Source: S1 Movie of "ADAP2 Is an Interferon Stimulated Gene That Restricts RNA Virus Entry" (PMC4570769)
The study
The authors study ADAP2, a phosphoinositide-binding protein with an Arf6 GTPase-activating domain and two PH domains, in human cell lines. They ask whether it has a role in interferon defence and virus entry, and examine its cell biology with tagged, overexpressed protein.

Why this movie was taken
Little was known about where ADAP2 sits in the cell and how it moves, and antibodies for staining the cell's own protein did not work. U2OS cells (human) were transfected with GFP-ADAP2 and filmed live from about 48 h after transfection; no virus or drug treatment is mentioned. Left panel: GFP fluorescence, reporting the tagged ADAP2. Right panel: differential interference contrast (DIC) of the same field, showing all cells, including those with little or no visible GFP. Images were taken every 10 min; the methods give about 24 h as the usual filming length, but this movie's exact duration is not stated. The file contains many repeated frames. No clock or scale bar is visible in the two frames supplied.

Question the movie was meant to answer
Where is GFP-ADAP2 in the cell, how does its distribution change over time, and what do the cell edges and interior of expressing cells look like?

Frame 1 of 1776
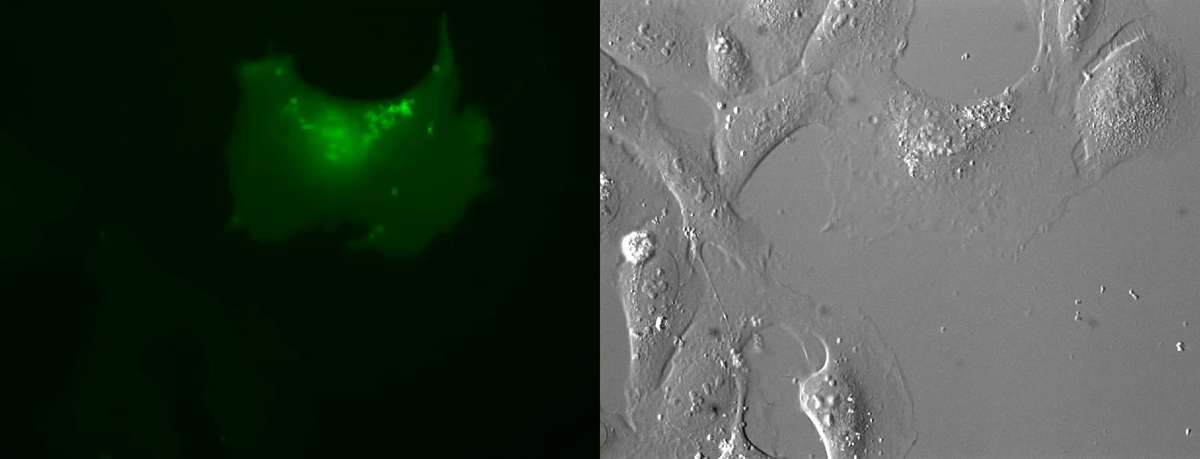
These are human U2OS cells, and one of them strongly expresses GFP-ADAP2, a regulator working where the plasma membrane meets the endocytic system. From other work, Arf6 in its GTP-bound state promotes actin-driven ruffling and the uptake and recycling of membrane; ADAP2 speeds Arf6's GTP hydrolysis, switching it off, while its PH domains bind phosphoinositides and can bring it to membranes. The movie asks which membranes the tagged protein occupies, and how vesicles and cell edges behave when it is overexpressed.

At the start, the expressing cell is broadly spread and thin, with a smooth concave edge, probably under tension between two anchored corners, and irregular margins elsewhere. GFP-ADAP2 occupies two pools: a diffuse one, which could be cytosol plus plasma membrane, and a concentrated one on clustered structures near the cell centre and along the concave edge. The central haze may partly reflect greater cell thickness. DIC shows refractile granules in the same region, so much of the bright signal probably lies on real vesicles. A few isolated peripheral bodies have brighter rims, suggesting ADAP2 on a limiting membrane; endosomes or macropinosomes are candidates, but no marker identifies them. Neighbouring cells show little GFP yet also contain granules, so granularity alone is not an ADAP2 effect. Movement cannot be judged yet.

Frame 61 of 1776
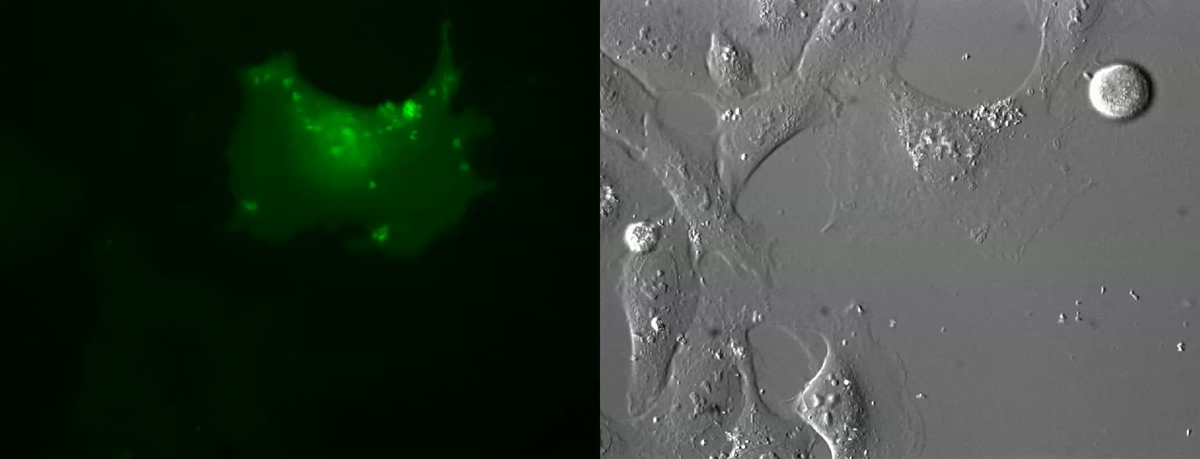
GFP-ADAP2 is now on more, and larger, discrete structures at the cell's margins, while the cell's outline and anchored corners barely change. Membrane traffic in this cell is therefore active without overall migration. A faint patch at the lower edge has become a bright cluster, and it coincides with a knot of vesicles in DIC. This strengthens the view that the tagged protein marks real vesicles, not just thicker cytoplasm. Other bright bodies now sit along both side margins and beneath the concave edge. They may be forming by uptake at the plasma membrane, moving outward from the centre, or fusing; images ten minutes apart cannot separate these.

The neighbour with little GFP contracts from a spread cell into a smooth sphere, leaving thin retraction fibres attached to the substrate. This is probably mitotic rounding, with focal adhesions dismantled and cortical tension raised. No blebbing suggests apoptosis, but only a later division would settle it. With so little GFP, it offers no evidence of an ADAP2 effect.

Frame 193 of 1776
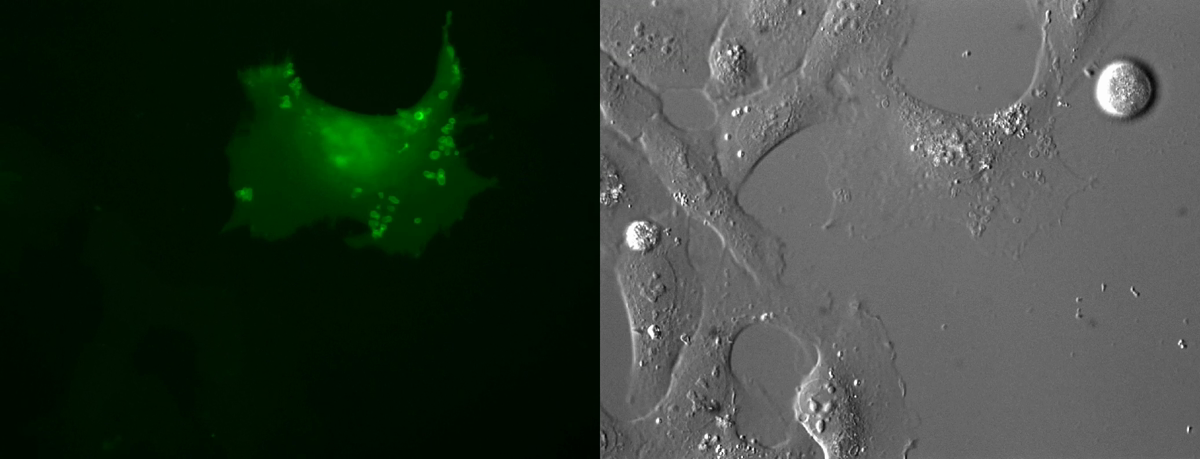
GFP-ADAP2 now clearly outlines the limiting membranes of vesicles: bodies that looked mostly solid appear as bright rings with dimmer centres. This strengthens the earlier hint that the tagged protein sits on the membrane rather than filling the lumen, although sharper focus probably contributes to the change.

The vesicle population also redistributes. Ringed vesicles multiply along the side facing the rounded cell, while the compact cluster at the lower edge loosens into separate rings extending inward. The small bright bodies along the concave edge on the other side of the nucleus become fewer or leave focus. Macropinosomes entering at the margin could explain the large peripheral rings, as could endosomes moving outward or swelling; no fluid tracer or endosome marker separates these. Short spikes project near the vesicle-rich side, so the edge remains active, yet the cell's anchored corners hold.

The low-GFP neighbour stays round and undivided, so mitosis remains unconfirmed.

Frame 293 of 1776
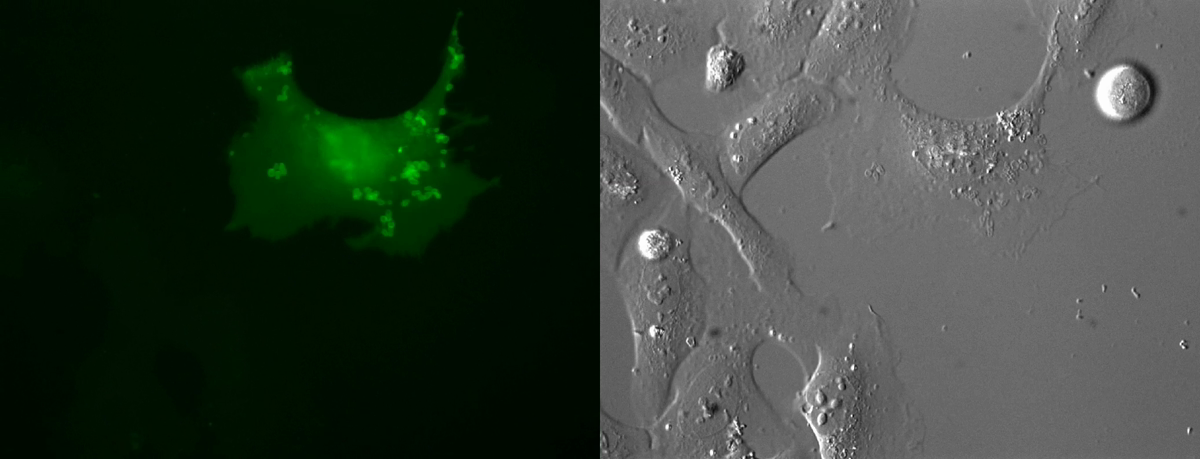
GFP-ADAP2 vesicles now travel mainly inward. The ringed group at the side margin opposite the round neighbour leaves the edge and advances stepwise toward the nucleus, staying together as a small cluster. On the other side, scattered rings gather into a dense aggregate beside the nucleus. This favours formation or uptake at the periphery followed by centripetal transport, and weakens steady outward movement as the explanation. Dynein pulling along microtubules is probable, although actin flow could contribute. The touching rings suggest tethering, but fusion is not resolved.

Small labelled bodies still line the anchored arm and neighbouring edge, so the periphery may be producing new vesicles as others depart. That edge also draws in slightly between spikes, probably retraction fibres, and a notch deepens in the lower margin. The cell is thus remodelling its edges without migrating.

The round neighbour remains undivided. Another low-GFP cell, near the opposite side of the field, contracts into a lumpy, compact body; division and death both remain possible.

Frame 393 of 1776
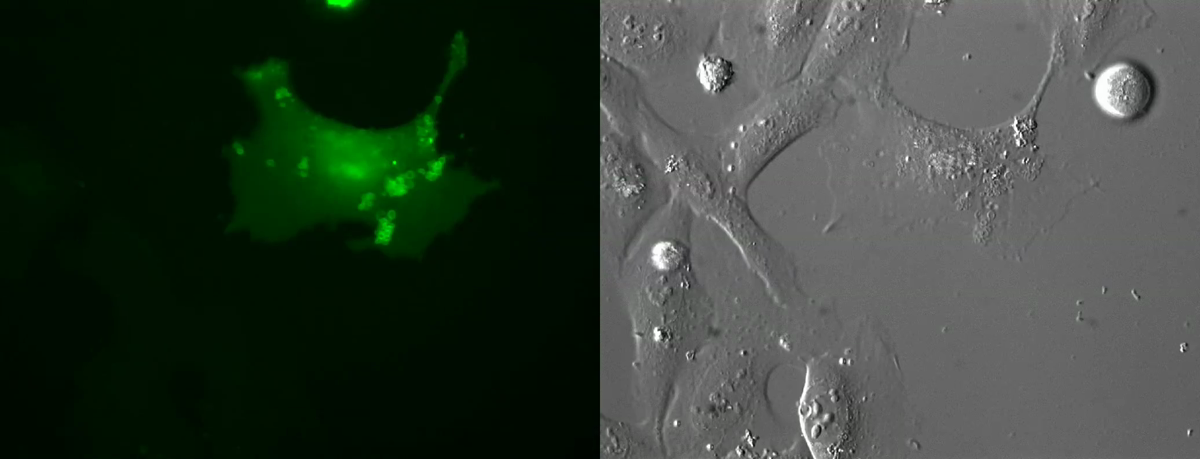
The GFP-ADAP2 vesicles are gathering into clusters as well as moving inward. The loose rings between the nucleus and the notched lower margin sort into compact groups. The lowest first scatters, then packs tightly beside the notch, and another rosette forms at the indented side margin. Many rings stay distinct, so tethering or crowding by motors and actin explains this better than wholesale fusion. The earlier "mainly inward" reading therefore needs qualifying, because some clusters assemble near the edge and stay there.

On the opposite side, the small group continues inward, while new labelled bodies appear near the margin behind it, supporting repeated peripheral formation. A patch beside the nucleus brightens, possibly from arriving vesicles or recycling membrane, although a focus change could contribute. The anchored arm thins and the side spikes largely disappear, so that edge is retracting locally.

A very bright, compact GFP-positive cell appears at the upper field boundary; its intensity may partly reflect thickness. Both rounded neighbours remain undivided.

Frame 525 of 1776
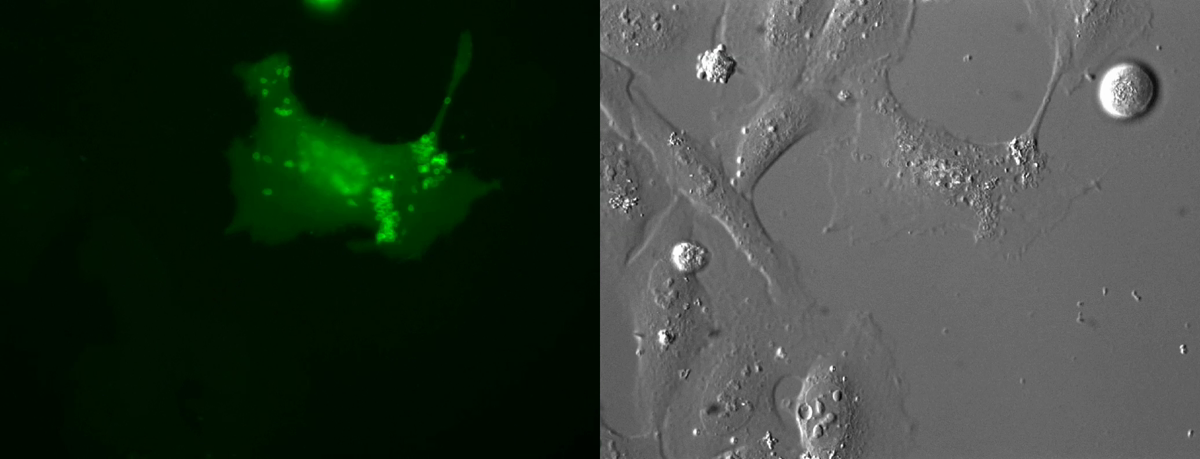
The GFP-ADAP2 vesicles are consolidating into larger assemblies. The separate groups between the nucleus and the notched lower margin close their gaps and become one column, while the two clusters at the base of the thin arm converge. Individual rings remain distinct inside both, again favouring tethering or transport along a shared cytoskeletal track, perhaps a microtubule bundle, over fusion.

New supply from the edge is now better supported. Small labelled bodies appear near the lower margins on both sides of the column, and later show as rings farther inward. They may be uptake vesicles that swell or recruit more ADAP2 as they travel. More rings also occupy the other anchored corner, whose cluster loosens, so gathering is not uniform. One ring stays nearly still within the arm, perhaps held by its narrowness.

The lumpy low-GFP neighbour becomes more lobed, making apoptotic blebbing more likely than mitosis. The smooth round neighbour still has not divided, so my earlier preference for mitosis weakens.

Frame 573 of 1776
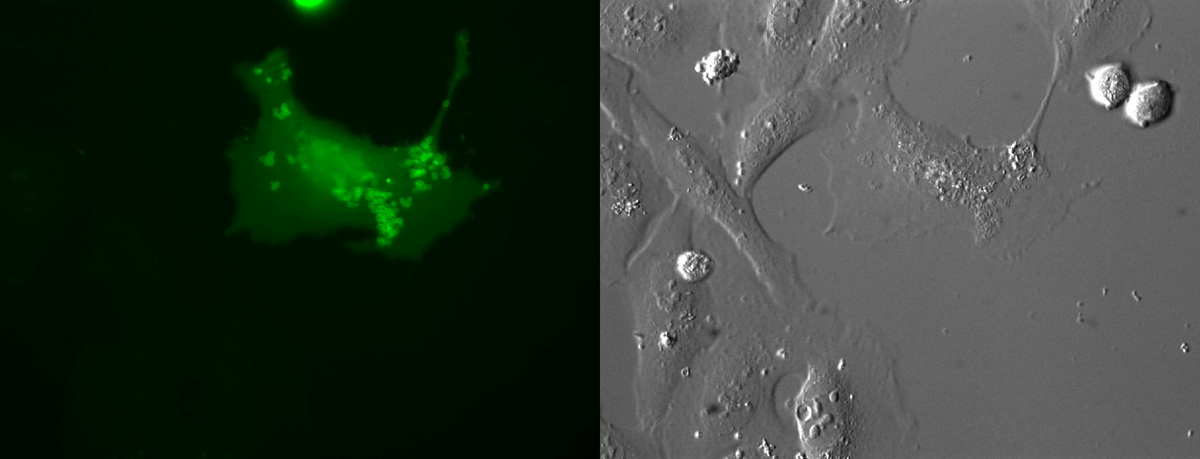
The smooth, round low-GFP neighbour divides: between two successive distinct images, one sphere becomes two smaller, touching cells with short projections on their outer faces. This settles the earlier doubt in favour of mitotic rounding. Anaphase and furrow ingression fall between images, so the actomyosin ring that presumably split the cell is not seen. The projections are probably polar blebs or early attachments as cortical tension relaxes. The lumpy neighbour stays lobed and undivided, as expected if it is dying.

In the expressing cell, GFP-ADAP2 vesicles extend from the top of the column toward the nucleus, bridging much of the gap, while the cluster at the arm's base spreads out. This fits continued transport along shared tracks, but the packing is reversible, so tethering must be loose. On the opposite side, scattered bodies gather into small groups. A bright body appears at the outer corner as its edge becomes beaded and slightly retracted; local uptake is possible, but so is membrane gathered by retraction.

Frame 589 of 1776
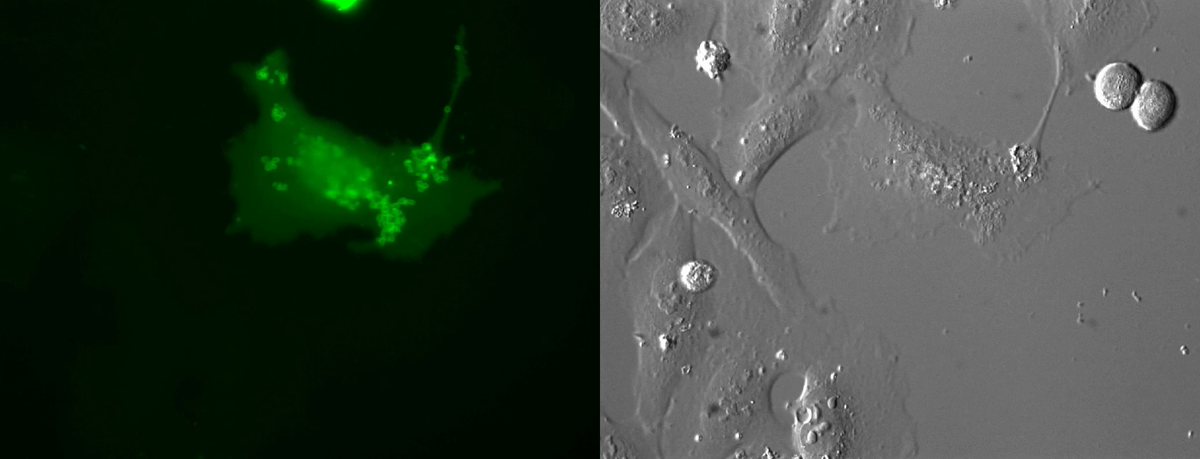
The two daughter cells lose their outer projections and become smooth, round and still pressed together. This favours polar blebs over early attachments, since blebs retract once cortical actomyosin is restored, whereas attachments should have led to spreading. Neither daughter has begun to flatten, and the images do not show whether abscission is complete. The lumpy neighbour stays lobed with its lobes rearranged, so its cortex is probably still blebbing, which fits a dying cell.

In the expressing cell, GFP-ADAP2 vesicles repack without much net travel. The column becomes shorter and broader, while the cluster at the arm's base draws together again after its earlier spreading. Such reversal supports loose tethering and motor-driven crowding rather than fusion. On the opposite side, the small groups open into chains of rings that reach slightly nearer the nucleus.

The bright body at the outer corner is no longer distinct. It was probably a short-lived membrane fold or a vesicle that has moved away, so it is weak evidence for uptake there.

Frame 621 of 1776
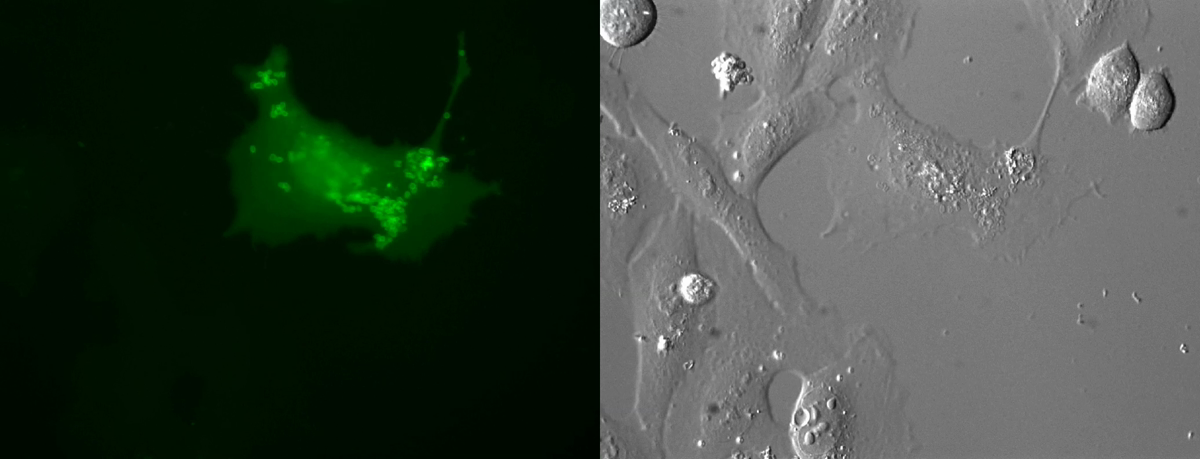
The daughter cells start to re-enter a spread, interphase-like state. Within one image interval both lose their smooth spherical outline and bright relief, and the larger develops pointed corners and a thin skirt. Cortical tension is probably falling as new focal adhesions form; images this far apart cannot show which part attached first. They still touch, so abscission remains unresolved. At the opposite upper corner, a smooth sphere with fine retraction fibres appears where a spread cell had been, suggesting another mitotic rounding, with division still to be shown.

In the expressing cell, GFP-ADAP2 vesicles shift locally: the column keeps its place, rings fill the gap toward the arm-base cluster, and the chains on the opposite side break into separate bodies. Gathering therefore remains reversible, although sharper focus helps resolve individual rings. The margin there draws in around an anchored spike, consistent with local retraction.

The lumpy neighbour shifts and loses its trailing fibre, as a dying, detaching cell would. The very bright GFP-positive cell is no longer in view.

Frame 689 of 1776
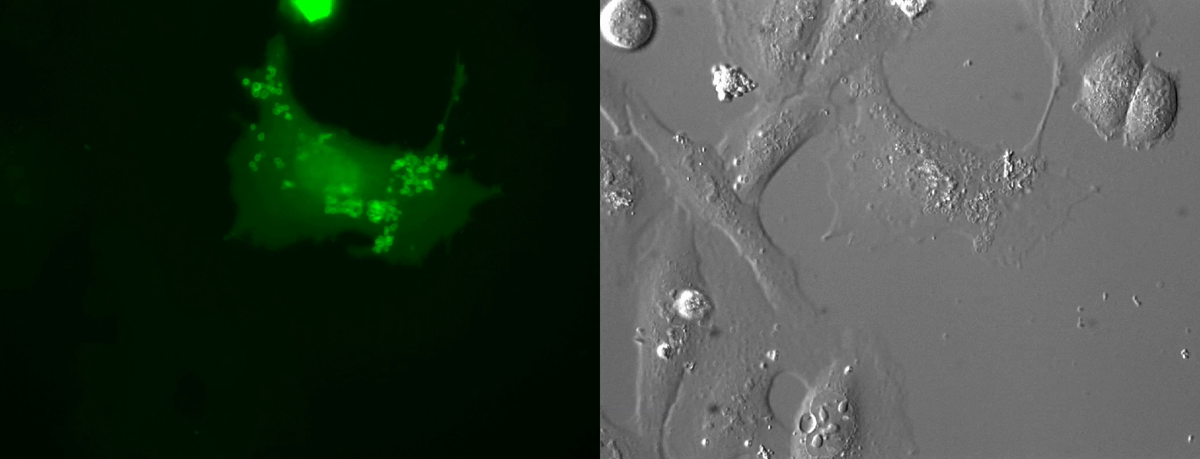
The GFP-ADAP2 vesicles partly disperse again. The column breaks into three groups: a compact block against the nucleus, one below it and a small knot beside the notched margin. Its bridge to the arm-base cluster is lost, and that cluster opens into many separate rings. Whole groups separating without rings visibly merging fits loosely tethered vesicles pulled along different tracks. In the upper anchored corner, rings become more numerous and reach toward the edge, and single rings appear closer to the nearby margin. Outward transport or fresh uptake could explain this, so inward traffic no longer dominates on that side. One ring stays held in the thin arm.

The daughter cells flatten further, enlarging along a broad shared boundary with small projections at their free edges, so re-adhesion is progressing. The upper-corner sphere remains undivided. The lumpy neighbour becomes rough and angular, consistent with death. An intensely GFP-positive body re-enters at the upper boundary; compact and refractile in DIC, it is probably a rounded, loosely attached or dying cell.

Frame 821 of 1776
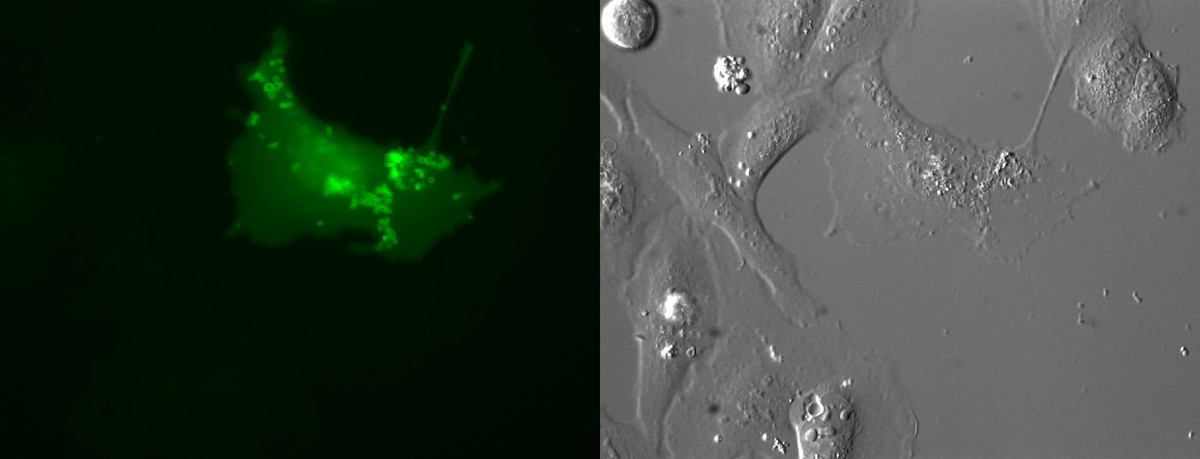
GFP-ADAP2 vesicles regroup, and some of the labelled membrane concentrates beside the nucleus. The compact block there loses its resolved rings and becomes a bright, dense patch that persists, while the separate groups below it rejoin into a chain reaching the notched margin. Minus-end transport toward the centrosomal region probably drives this, with close packing, fusion or transfer into a recycling compartment all possible; thickness or focus could also hide individual rings. The arm-base cluster likewise tightens on its nuclear side. In the upper corner, rings draw into a rosette, then spread back along the corner, so gathering is still reversible there. Isolated bodies appear near several margins, consistent with continued peripheral supply.

The daughter cells flatten so far that their boundary nearly disappears from DIC relief, while short processes fringe their free edges. The low-GFP cell near the lower boundary holds one or two large vacuoles beside its nucleus; their relief is opposite to that of the raised nucleoli inside the nucleus. A large vacuole can therefore form without strong GFP-ADAP2 expression. The upper-corner sphere remains undivided.

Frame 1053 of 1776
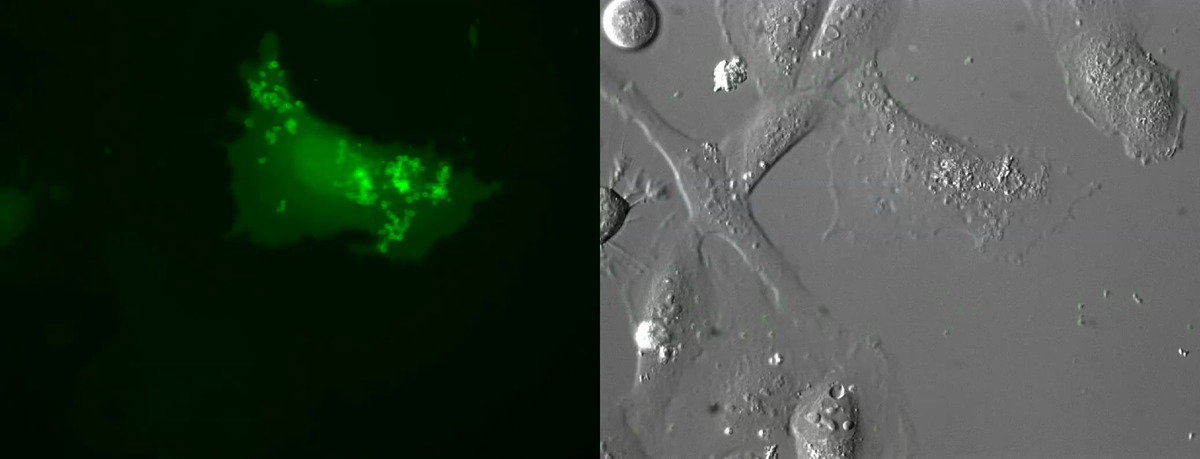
The expressing cell loses its thin anchored arm. The arm stays taut and slowly dims, then its GFP-ADAP2 signal falls about tenfold between two neighbouring images, while a very faint, continuous thread stays along its former path. The arm's cytoplasm therefore probably drained or recoiled into the cell, leaving a membrane tether or retraction fibre instead of a clean break. A brighter stub appears near the thread's far end afterwards. The rest of the cell stays spread, so this is local retraction, not migration.

The dense patch beside the nucleus lengthens into a bar, then opens partly into rings. This weakens fusion or a stable recycling compartment and favours close packing. Bodies that overlay the nucleus shift to its flank, leaving a smooth oval of diffuse signal over it, from nuclear protein, cell thickness or both. Scattered rings beyond the former arm base gather into a new cluster near the side corner, while the lower chain loosens and re-forms. In the upper corner, a curved labelled strand appears briefly, perhaps a tubule or membrane fold, before rings spread there.

A low-GFP cell at the opposite field boundary rounds up, leaving radiating retraction fibres, probably entering mitosis; its stronger GFP haze may simply reflect thickness. The upper-corner sphere still has not divided, so mitotic delay or a detached, unhealthy cell remain possible.

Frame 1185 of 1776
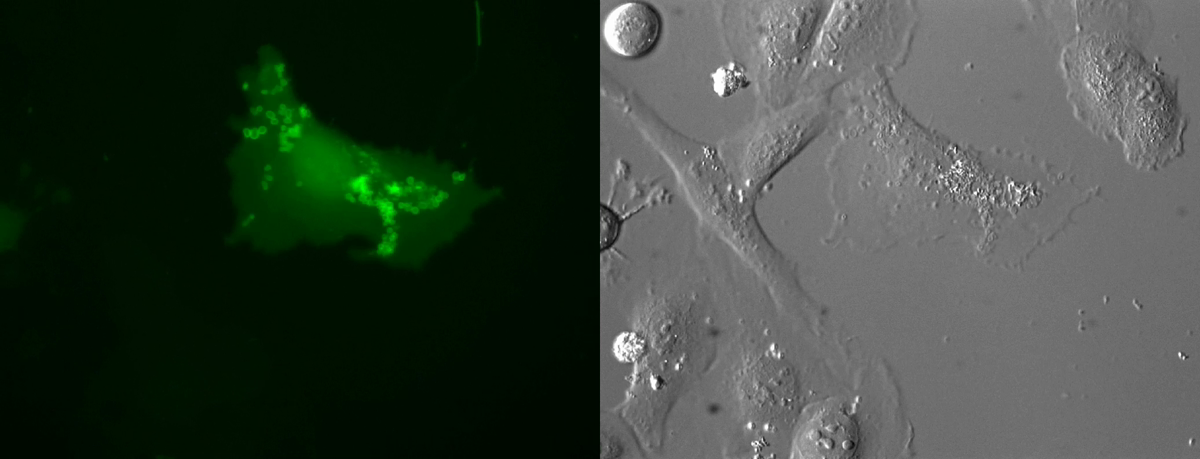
The GFP-ADAP2 vesicles join up again on the side that lost the arm. The side-corner cluster opens into a loop and then stretches into an arc that links with the dense perinuclear patch, while its outer edge stays at about the same distance from the nucleus. The lower chain tightens into a stalk reaching the notched margin. Many rings stay distinct within the arc, favouring crowding along shared tracks, probably microtubules, over wholesale fusion; net inward transport is not evident here. Isolated bodies appear near the side margin, and late in the interval paired rings lie at the former arm base and an elongated body near the opposite lower corner. Peripheral supply is therefore still plausible. In the upper corner, rings spread apart, so not all vesicles gather.

The thread left by the arm persists, and its far part becomes a long, brightly labelled segment, while the stretch next to the cell stays faint. This continuity supports a tether or retraction fibre.

The cell at the opposite boundary stays round and undivided on thick, branched retraction fibres, so mitosis there is unconfirmed. The upper-corner sphere is unchanged.

